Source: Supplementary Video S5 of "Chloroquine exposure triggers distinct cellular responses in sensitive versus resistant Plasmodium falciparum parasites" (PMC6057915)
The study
The authors expose chloroquine-sensitive and chloroquine-resistant strains of the malaria parasite, grown in human red blood cells, to chloroquine doses scaled to each strain's IC50, and compare survival and cell morphology by live imaging and electron microscopy.

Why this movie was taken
It follows the contents of the digestive vacuole, the acidic compartment where haemoglobin is broken down and haemozoin crystals are formed and stored. Live 3D7 parasites (chloroquine-sensitive) were pre-loaded with Fluo-4 AM for 1 h, then treated with chloroquine at 20x IC50 for 2 h. Green is Fluo-4, used here as a marker of digestive vacuole contents, where it accumulates. In DIC, haemozoin appears as dark structures. Layout, judged from the frames: top left, Fluo-4; top right, DIC; bottom left, overlay; bottom right, empty. Confocal microscope. 50 frames; no clock or scale bar is visible, and the frame interval is not stated.

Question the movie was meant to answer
After chloroquine treatment, where are the Fluo-4 signal and the dark haemozoin within the infected cell, how do their positions compare, and does either move or change over time?

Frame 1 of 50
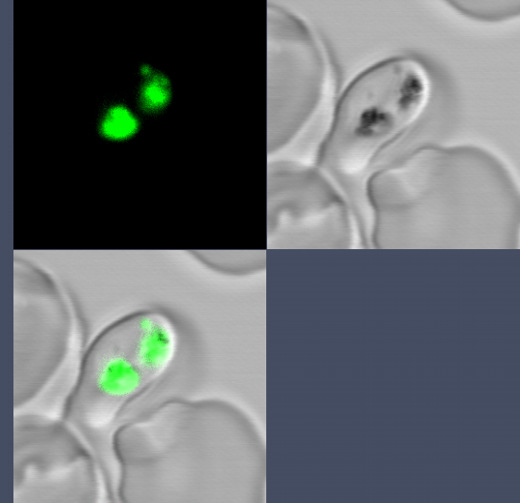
The malaria parasite lives inside a red cell, takes up the host's haemoglobin and digests it in its acidic digestive vacuole, where the released toxic haem is locked away as haemozoin crystals. Chloroquine, a weak base, is known to concentrate in this vacuole and block haem crystallisation; micromolar doses have been reported to make its membrane leaky (PMC5354557). In 3D7 the vacuolar pump PfMDR1 moves Fluo-4 into the vacuole, and chloroquine given first nearly abolishes that loading (PMC4501111). Because the dye went in before the drug here, it can show where vacuolar contents are 2 h later.

The infected, elongated red cell holds two separate haemozoin clusters, one near its middle and one near its rounded end, while its neighbours show neither pigment nor Fluo-4. Each cluster lies within its own Fluo-4 patch, so the vacuolar contents still look largely confined, with little signal in the surrounding cytoplasm at this display level. The central patch is saturated, which hides internal detail. The end patch is uneven, with some crystals at its outer edge and a small Fluo-4-positive body beside it, over a faint dark DIC spot. Small dark bodies also lie apart from the main cluster in the paper's chloroquine-treated 3D7 movie (Video S4) but not in its untreated one (S3), so this body may be a minor haemozoin-containing compartment.

The two large clusters probably mean two parasites in one host cell, though a divided vacuole is possible; no parasite boundary is clear. One frame cannot attribute this arrangement to chloroquine.

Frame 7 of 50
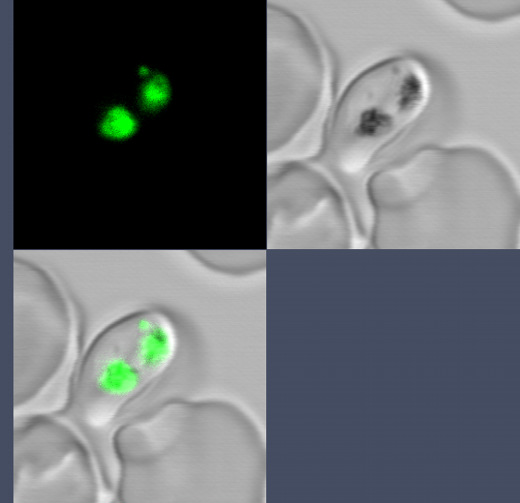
The haemozoin crystals keep moving inside their two vacuolar compartments, which suggests a fluid, uncrystallised interior even after 2 h of chloroquine. The dark clusters change outline from frame to frame with no net direction: in the central one, a dark clump reaches the rim of the Fluo-4 patch at frame 4, on the side facing the host cell's free edge, and the crystals are more compact by frame 7. The bulk of each cluster stays with its Fluo-4 patch, so crystals at an edge are a passing arrangement. The untreated 3D7 parasite in the paper's Video S3 shows crystals tumbling too, so this motion need not be a drug effect.

The central compartment loses some Fluo-4 brightness and is no longer uniformly saturated, and the end compartment also dims slightly. The surrounding cytoplasm does not visibly gain signal, so photobleaching is the likelier cause, although a slow, diluted leak or focus drift remains possible. The small Fluo-4-positive body and its DIC spot persist together beside the end compartment, supporting a real, separate structure, perhaps a vesicle or a small pigment compartment.

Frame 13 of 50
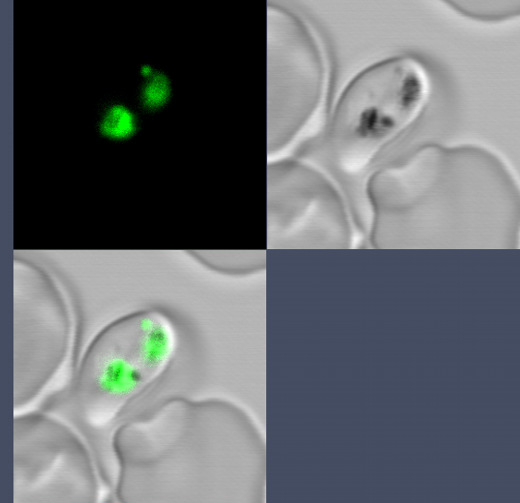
The crystals in the central vacuolar compartment have loosened into a larger mass and a smaller clump, and the clump now sits at the rim of the Fluo-4 patch. Crystals reach this side at frame 8 and again by 13, when the clump looks distinct. Most of the haemozoin stays within the dye, but part of it lies at or just beyond its visible edge. The clump could be escaping or in a separate compartment, but crystals pressed against the membrane, or lying outside the confocal slice, would look the same.

Inside the patch, the dimmer streaks roughly match the main crystals, probably because haemozoin excludes the dye or absorbs light. Both main compartments keep fading, but the small body does not, and by now it matches the end compartment in brightness. This unequal fading weakens simple bleaching as the whole explanation, though crystal movement and focus could contribute; the cytoplasm still shows no gain that would support leakage.

At frames 12 and 13 the host red cell's flank also spreads broadly into the gap between its two uninfected neighbours. Neither vacuole moves with it, which fits a flexible host membrane rather than a rearrangement of the parasite.

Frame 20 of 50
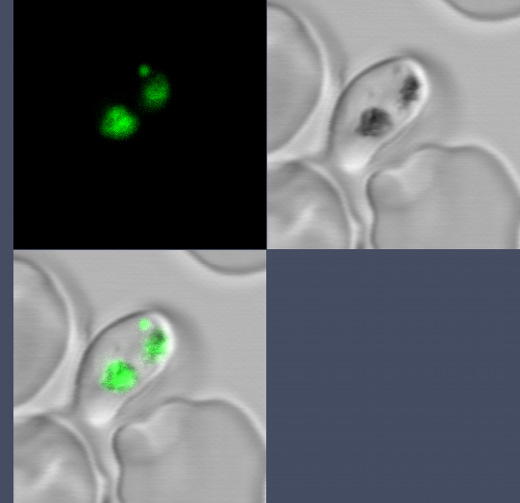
The loose haemozoin clump in the central compartment rejoins the main crystals, so these crystals probably share one fluid-filled vacuole. The clump still projects toward the rim of the Fluo-4 patch through frame 18, by then mostly as an arm joined to the main mass. It spreads into a broader mass at 19, and the crystals form one compact, rounded cluster by 20 that largely overlaps the patch. A crystal drifting against the vacuole membrane and back explains this better than escape or a separate enclosure, though movement in depth could also contribute.

The small Fluo-4-positive body keeps its place, wandering only slightly with its DIC spot, and keeps its brightness. The darker gap beside it comes mainly from fading of the end compartment's edge. It is probably a separate compartment, but a thin connection cannot be excluded.

Both main compartments dim further without a visible cytoplasmic gain, which still fits bleaching but does not rule out a dilute leak. The host's flank, spread widely from about frame 13, draws back between 18 and 21, while both vacuoles hold their positions.

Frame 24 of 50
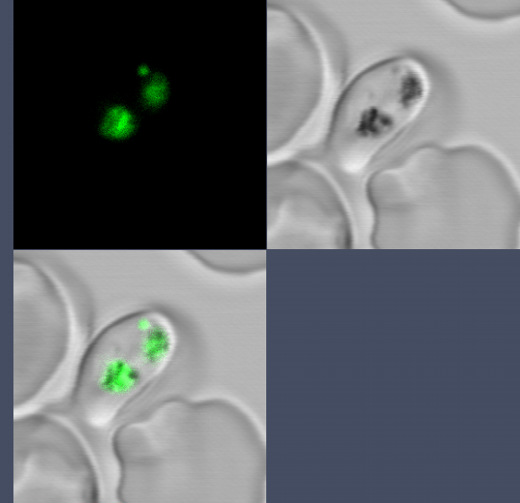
The crystals in the central vacuole break up again, so the compact cluster at frame 20 was only one passing arrangement of mobile haemozoin. The cluster stays rounded through about frame 22, then opens at 23 and 24 into several dark clumps, one of them at the rim of the Fluo-4 patch. Repeated loosening and regrouping, with no sustained outward travel, fits crystals tumbling in vacuolar fluid better than escape.

The brightest Fluo-4 now lies roughly in the gap between the main crystals and the rim clump, while the signal is weak over the clump itself. The dye therefore probably fills the fluid between crystals, with haemozoin excluding or shading it, which would make the patch edge an imperfect guide to the vacuole membrane.

The end cluster also reshapes, becoming slightly broader, but remains with its dimmer Fluo-4 patch. The small Fluo-4-positive body stays in place, and the cytoplasm still shows no visible dye gain.

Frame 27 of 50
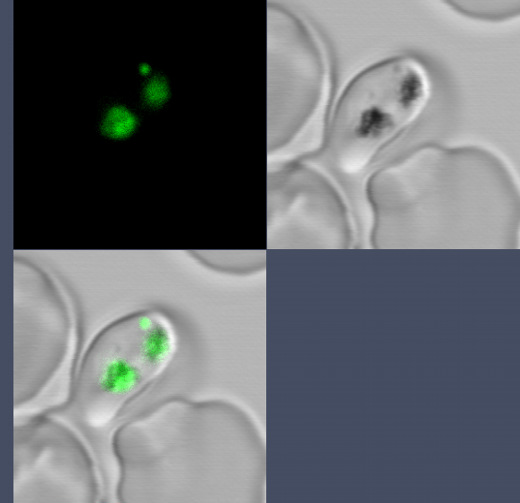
The haemozoin in the central vacuole regroups again, and quickly: the rim clump is distinct at frame 24 but no longer stands apart at 25. By 27 most crystals form one compact mass, with a paler extension toward the former clump's side. The visible haemozoin now lies almost wholly within the Fluo-4 patch. A second return from the rim strengthens the case for crystals tumbling inside one vacuole, although the clump may partly have moved out of focus.

As the clump rejoins, the bright Fluo-4 gap disappears and the dye becomes more even and dimmer. This fits vacuolar fluid filling whatever space the crystals leave, so that gap was probably a passing pocket rather than a fixed dye store.

The end compartment's crystals reshuffle slightly, some reaching its outer edge at 26, but stay with their dye. The small Fluo-4-positive body remains separate and bright, with at most a slight drift. The cytoplasm shows no visible dye gain, so release of vacuolar contents remains undetected.

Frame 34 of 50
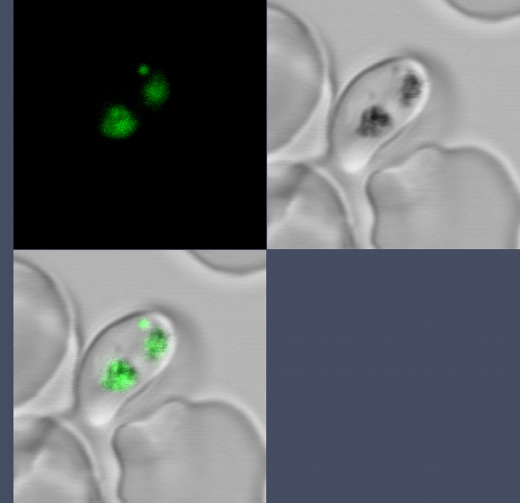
The haemozoin in the central vacuole keeps rearranging but stays inside its compartment. From the compact mass at frame 27, the crystals open into several clumps, and by 34 the darkest ones lie on the side facing the end compartment. The edge of the Fluo-4 patch is notched over these crystals, and the dye is brighter to either side. This again fits crystals displacing or shading dyed vacuolar fluid. The brightest part of the dye shifts between frames, as at 32, so there is no steady flow in one direction.

The end cluster becomes looser and paler in DIC by 34, probably because crystals turn or move in depth; dissolution is not needed to explain it.

Both compartments dim further, and the small Fluo-4-positive body, which had held its brightness, now begins to fade too while keeping its DIC spot and its separation. Bleaching still explains fading in all three most simply, but the body's late start needs something more: it may have drifted toward focus earlier, or have been resupplied with dye. The cytoplasm still gains no visible signal, though a dilute leak would be missed.

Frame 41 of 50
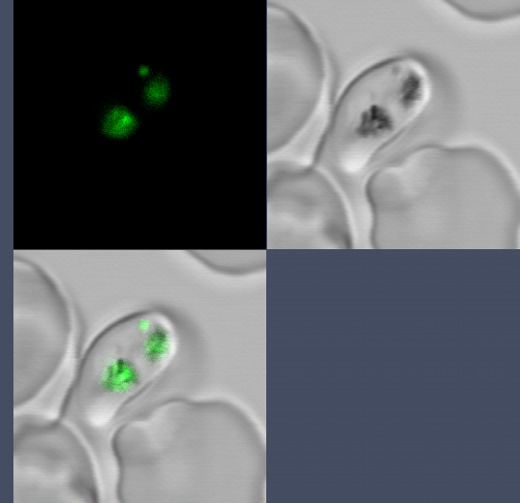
The host red cell changes shape while the parasite's vacuolar compartments stay in place. From about frame 36, the infected cell's flank gradually extends toward the neighbouring red cell near its narrow end, and by 41 it lies firmly against that cell's outline. A wider spread of the same flank came and went between about 12 and 21, so this is one more excursion of a flexible membrane. The neighbour's contour and internal shading shift too, so the red cells are probably settling against each other. Neither compartment is carried along, and nothing links this to chloroquine or to vacuole rupture.

Haemozoin in the central vacuole keeps tumbling: it forms a rounder, looser mass at 36, then uneven clumps by 40 and 41. The notch in the Fluo-4 patch has gone. A compact bright spot of dye sits toward that side at 36 to 38, evens out by 40 and returns at 41, apparently between crystals. This supports dyed fluid shifting as crystals move.

The end cluster stays dark and within its dye, which supports reorientation rather than dissolution. The end compartment looks slightly dimmer, the small Fluo-4-positive body stays separate and keeps fading slowly, and the cytoplasm gains no visible signal.

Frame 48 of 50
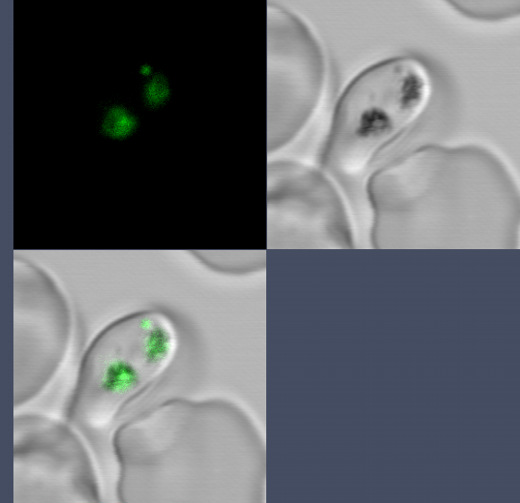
Haemozoin in the central vacuole gathers partly around a pocket of dyed fluid. The bright Fluo-4 patch of frame 41 breaks up by 43. A compact bright spot appears at 44 on the side toward the narrow end, jumps to the side facing the end compartment at 45 and 46, and lies nearer the centre at 47 and 48, where it matches a paler gap among the dark crystals. Dye filling the space that crystals leave explains this better than a fixed store or release, though a small dye-rich inclusion tumbling with the crystals is also possible. The end cluster also shuffles, with crystals over its tip-facing edge at 46 and 47, but stays with its dye.

The small Fluo-4-positive body and its DIC spot wander together by small steps, without net travel, so they probably are one structure. All three Fluo-4 signals look dimmer, without visible cytoplasmic gain.

The host cell's flank draws back, mostly after 45, so this extension too is reversible. Uninfected neighbours change contour as well, which fits flexible red cells shifting against each other, while the vacuoles hold their positions.

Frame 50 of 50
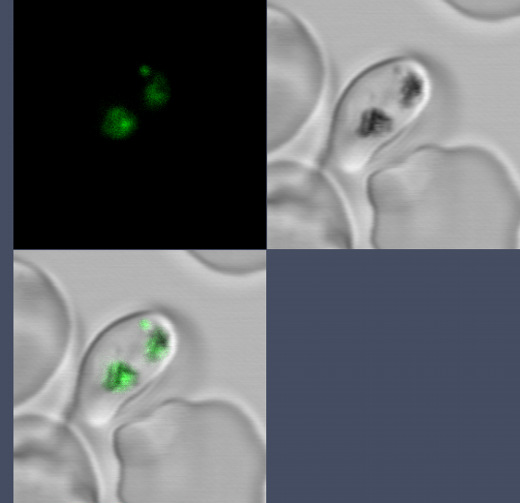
Haemozoin is still tumbling in both vacuolar compartments as the movie ends. In the central vacuole, the crystals loosen at frame 49 and close into an angular, streaked mass by 50, so the dyed pocket of frame 48 breaks up and a small bright spot re-forms nearer the side facing the flank. The end cluster packs darkly toward the rounded tip by 50, where Fluo-4 is weak, while the dye stays stronger on the opposite side. The end compartment thus repeats the notch seen in the central one at 34, supporting displaced or shaded vacuolar fluid in both.

The small Fluo-4-positive body and its DIC spot remain separate. Over the whole movie, haemozoin and dye share compartments that hold their positions, while their arrangement inside keeps changing. The displayed dye signal falls to about a third of its starting level in the central compartment and a quarter in the end one, but only to about three-quarters in the small body. No dye release into the cytoplasm is visible, but leakage before imaging, or a dilute leak, cannot be excluded. The untreated 3D7 parasite of Video S3 also tumbles its crystals, so that motion is not a drug effect by itself, but no untreated Fluo-4 movie is available to test the dye pattern.

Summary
The parasite digests host haemoglobin in its acidic digestive vacuole and stores the freed haem as haemozoin crystals. Chloroquine is known from other work to accumulate there and block this crystallisation. In this infected red cell, two large pigment-bearing compartments, probably two vacuoles, hold their positions from frame 1 to 50 while their crystals keep tumbling. A third, small Fluo-4-positive body with its own dark DIC spot stays beside the end compartment throughout.

In the central vacuole, a clump stands apart at the Fluo-4 rim by frame 13, rejoins by 20, separates again at 24 and regroups by 27. Such returns suggest crystals moving in shared fluid rather than escaping. Dye brightens where the crystals thin out and dims where they gather, as at 41 and 50, so it probably fills the space between them.

Displayed Fluo-4 falls to about a third in the central compartment and a quarter in the end one without visible cytoplasmic gain, most likely in large part through bleaching. The small body holds its brightness until about frame 30, so uniform bleaching is not the whole story. The host's flank spreads at about 12–18 and again at 37–45, withdrawing each time, independently of the vacuoles.

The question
Fluo-4 and haemozoin largely share the same two compartments (frames 1, 27, 50), and the small body pairs dye with a faint dark spot that is probably pigment. They do not match in detail: the dye is weak over many crystals, and haemozoin sometimes lies at or just beyond the dye's edge (4, 13, 24). The crystals rearrange continually without net travel; the dye shifts locally and fades, but neither visibly spreads into the cytoplasm.

Dye was loaded before the drug. In 3D7, PfMDR1 pumps Fluo-4 into the vacuole and prior chloroquine nearly abolishes this (PMC4501111), so dye in a pigment compartment points to vacuolar origin. The authors' caption draws that conclusion, but no compartment is seen to bud off here, and direct uptake of dye by a separate compartment is not excluded.

The movie answers clearly for position and movement in this cell, within one optical plane. It answers only partly for chloroquine's effect: there is no untreated Fluo-4 control, the drug acted for 2 h before imaging, and a dilute or earlier leak would be missed. With the 24 nM IC50 reported for 3D7 elsewhere (PMC4501111), 20x is about 0.5 µM, below the micromolar doses linked to vacuole leakage (PMC5354557), so retained dye is not surprising. Fluo-4 also responds to calcium, so its fading need not mean dye loss.

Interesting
First, the small Fluo-4-positive body probably is a minor haemozoin-containing compartment derived from the vacuole. Its dye and DIC spot move together, and the chloroquine-treated 3D7 parasite in Video S4 has several similar small dark bodies apart from its main pigment, whereas the untreated one in S3 has none. I am fairly sure it is a distinct structure and moderately confident of its identity, since one cell per condition is weak evidence. Timed imaging from drug addition with a vacuole-membrane marker, then correlative electron microscopy, would show whether it forms by budding.

Second, one red cell holds two large pigment compartments. Two parasites are likelier than one divided vacuole, because the separate bodies in S4 are far smaller than its main cluster, but no parasite boundary is visible. Nuclear and parasite-membrane stains with a z-stack would decide.

Third, crystals still tumble after 2 h of chloroquine, as they do in the untreated parasite of S3, suggesting the vacuole remains fluid. The main pigment of the treated parasite in S4 is compact and rearranges much less. Dose, duration or parasite state could explain the difference. Timed crystal tracking in untreated, treated and killed parasites of sensitive and resistant strains, alongside a pH reporter and regrowth assay, would show whether motion reports viability.

